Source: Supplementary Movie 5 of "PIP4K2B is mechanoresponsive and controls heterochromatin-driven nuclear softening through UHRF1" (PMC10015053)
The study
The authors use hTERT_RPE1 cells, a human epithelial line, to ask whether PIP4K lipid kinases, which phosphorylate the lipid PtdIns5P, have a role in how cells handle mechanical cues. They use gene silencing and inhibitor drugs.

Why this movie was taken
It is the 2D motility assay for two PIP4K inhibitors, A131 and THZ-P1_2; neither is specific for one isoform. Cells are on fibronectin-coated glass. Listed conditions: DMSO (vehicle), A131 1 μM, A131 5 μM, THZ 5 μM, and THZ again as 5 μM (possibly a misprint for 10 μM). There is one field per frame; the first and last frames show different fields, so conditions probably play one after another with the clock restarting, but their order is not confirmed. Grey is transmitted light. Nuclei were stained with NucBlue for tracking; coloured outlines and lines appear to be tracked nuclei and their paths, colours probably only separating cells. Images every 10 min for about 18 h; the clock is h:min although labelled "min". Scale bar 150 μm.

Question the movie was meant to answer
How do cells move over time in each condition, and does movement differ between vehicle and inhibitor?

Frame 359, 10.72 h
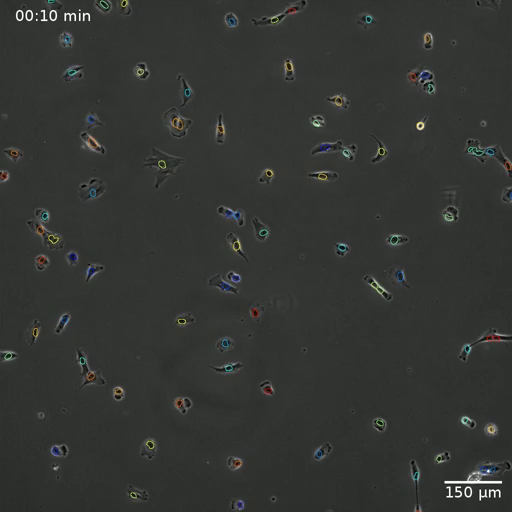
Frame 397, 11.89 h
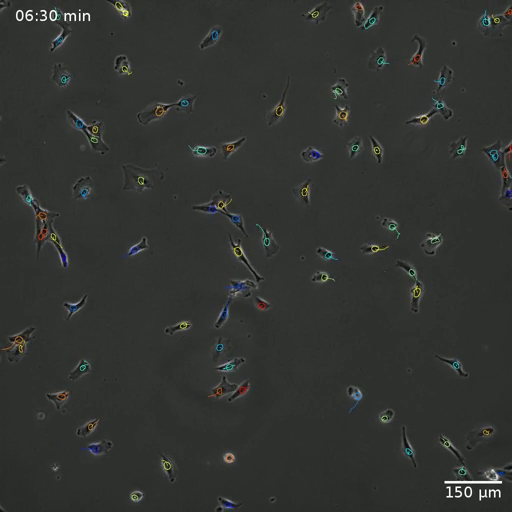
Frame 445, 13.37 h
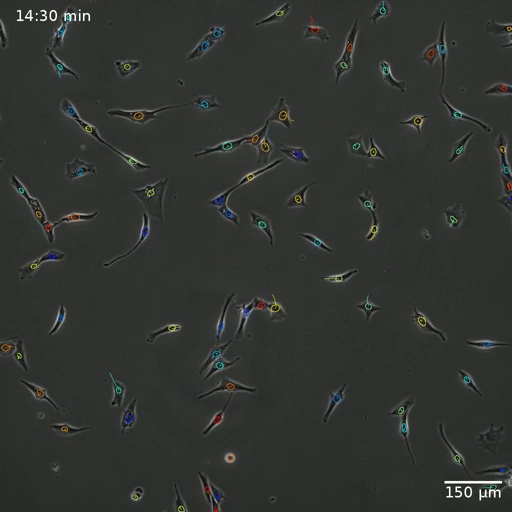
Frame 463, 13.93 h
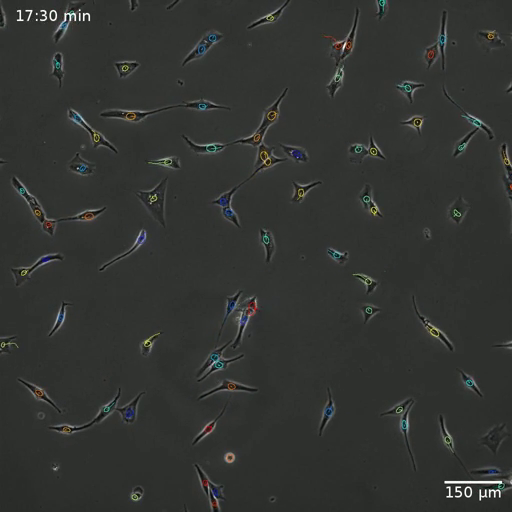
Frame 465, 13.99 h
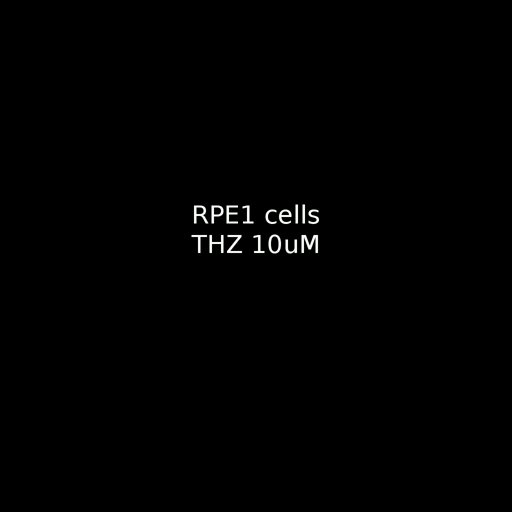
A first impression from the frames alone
Two-stroke migration: a long process is laid out first, then the nucleus moves along it. Frames: the central spindle holds a long process while its nucleus stays put through about 7:00; by 9:40 the nucleus lies well along that direction and the long process trails behind. A later spindle shows the same order: its process is short of the upper cluster at 14:30, touches it by 15:10, and the nucleus advances into the group by 17:30. Inference: protrusion and nuclear translocation are separated in time, resembling nucleokinesis in migrating neurons rather than the continuous crawling of vehicle cells. This could explain both long processes and low average speed, and suggests delayed body contraction rather than lost contractility.

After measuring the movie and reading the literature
One long cell turns back along its tail
Two of two drug-treated cells said to lay out an arm and then pull the nucleus along it had first moved the other way; in one of them the arm was seen to form as a left-behind tail, and a special two-step way of moving is neither shown nor fully excluded.

The first reader saw two cells under 5 µM THZ-P1-2 lay out a long process and then move the nucleus along it, and proposed a neuron-like two-stroke mode. The test this needs most, a clean tip-to-nucleus lag in vehicle cells, was not obtained, so I can say that the mode is unsupported, not that it is disproved.

Both cells were followed frame by frame in a segment without splices. In two of two, the nucleus first moves away from the process. The central cell already carries its thin lower process at the first frame; for two hours nucleus and lower tip move in opposite directions, then the nucleus turns, creeps down, and speeds up smoothly to 18-28 µm/h before the upper tail retracts over about 1.5 h. So the process does come before the main translocation here, but the nucleus is not still, and there is one translocation.

In the second cell, one of two, the process is watched forming as a trailing tail. The cell leaves the upper cluster, meets the lower cell, stalls, and about four hours later returns along that tail. Tip and nucleus start within about an hour of each other, although the tip finishes first. Whether the contact caused the reversal is untested.

Field-wide results are mixed. THZ 5 µM nuclei are slower (10.7 against 18.0 µm/h). At matched speed, step variability does not differ significantly from vehicle (0.64, n=34; 0.63, n=30; p=0.21), and the longest process predicts later movement no better than in vehicle (p=0.22-0.49). Against my reading, step autocorrelation is higher in THZ in every shared speed bin, the 10-15 µm/h bin shows more pauses, and the unreliable automatic tip tracks put the tip 150 minutes ahead in both cells. None of these was tested for significance.

Vehicle cells form tails of about 100 µm, but the vehicle reversal I viewed was a compact cell turning round. One sh-2B#3 cell in Movie 3 looks similar, unmeasured.

The paper gives pooled speed and persistence (Fig. 6E); I found nothing on process-nucleus timing, but saw only the caption of Supplementary Fig. 9. No literature paper was opened; abstracts describe delayed end-to-end repolarisation and reversal after collision.

I conclude that ordinary polarity reversal is the likelier account (about 65%), for these two cells only. Several fields per dose with labelled myosin and centrosome would decide.

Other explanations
(1) Two-stroke, nucleokinesis-like movement under THZ: for, process before main translocation in the central cell, tip finishing before the nucleus in the second, lag correlation peaking at 150 min in both, higher step autocorrelation; against, second cell's near-simultaneous start and tail origin, one translocation per cell without repeated cycles, CV and process-direction tests not different from DMSO. About 12%. (2) Slower rear retraction under THZ giving longer-lasting tails without a new mode: for, slightly higher aspect of isolated cells (1.65 against 1.51; last third 1.76 against 1.55; no test done); against, DMSO tails of about 100 µm, loose masks, one field. About 30%, compatible with the best explanation. (3) Slowness alone explains higher unmatched step variability: CV in all three slow segments is 0.68 and is equal when matched at 10-20 µm/h; but autocorrelation and the 10-15 µm/h bin are not explained by it. About 60%. (4) Overlay or splice artefact: no splice found; outlines swap in the crowded upper cluster, but both key nuclei are visible throughout. Under 5%. (5) Attraction to the upper cluster: the process ends beside it, but it marks where the cell came from. About 10%.

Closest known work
The only paper opened was the source, PMC10015053 (keyword passages); it reports slower movement with PIP4K inhibitors and not this sequence. No literature paper was opened; what follows is from titles and abstract openings only. PMC7153896: cells on microlanes depolarise at one end and repolarise to the other after a delay; same reversal, but on imposed lanes. PMC5161303, PMC4552721, PMC5988567: reversal or stopping after collision, other cells. PMC7490296: neuronal process extension then cell-body translocation. PMC10881163: fibroblasts retract a narrow rear abruptly. PMC11062138: review of 1D mesenchymal migration. What is left as new: at most the example itself, one tail-to-front reversal in an RPE1 cell under THZ.

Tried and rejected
Automated tip walking ran into neighbours (lower end stuck at 229 µm; second cell's upper tip appears to recede after 448 although the kymograph does not show this), so its lag correlations are reported as contrary evidence but not trusted. The first kymograph axis for the second cell missed it and was redone. Segmentation is loose and the process-direction statistic was not validated on the two cells. The reversal counter found 8 THZ 5 tracks; the 7 listed include neither of the two cells, so it missed at least one visible case and is biased by speed; its counts (DMSO 18, THZ 5 8, THZ 10 23, A131 1 µM 8, A131 5 µM 0) are not used. One Movie 3 crop held no suitable cell. Not run: significance of the autocorrelation difference, lag in vehicle cells, tracking of Movies 3 and 4, viewing of Supplementary Fig. 9.

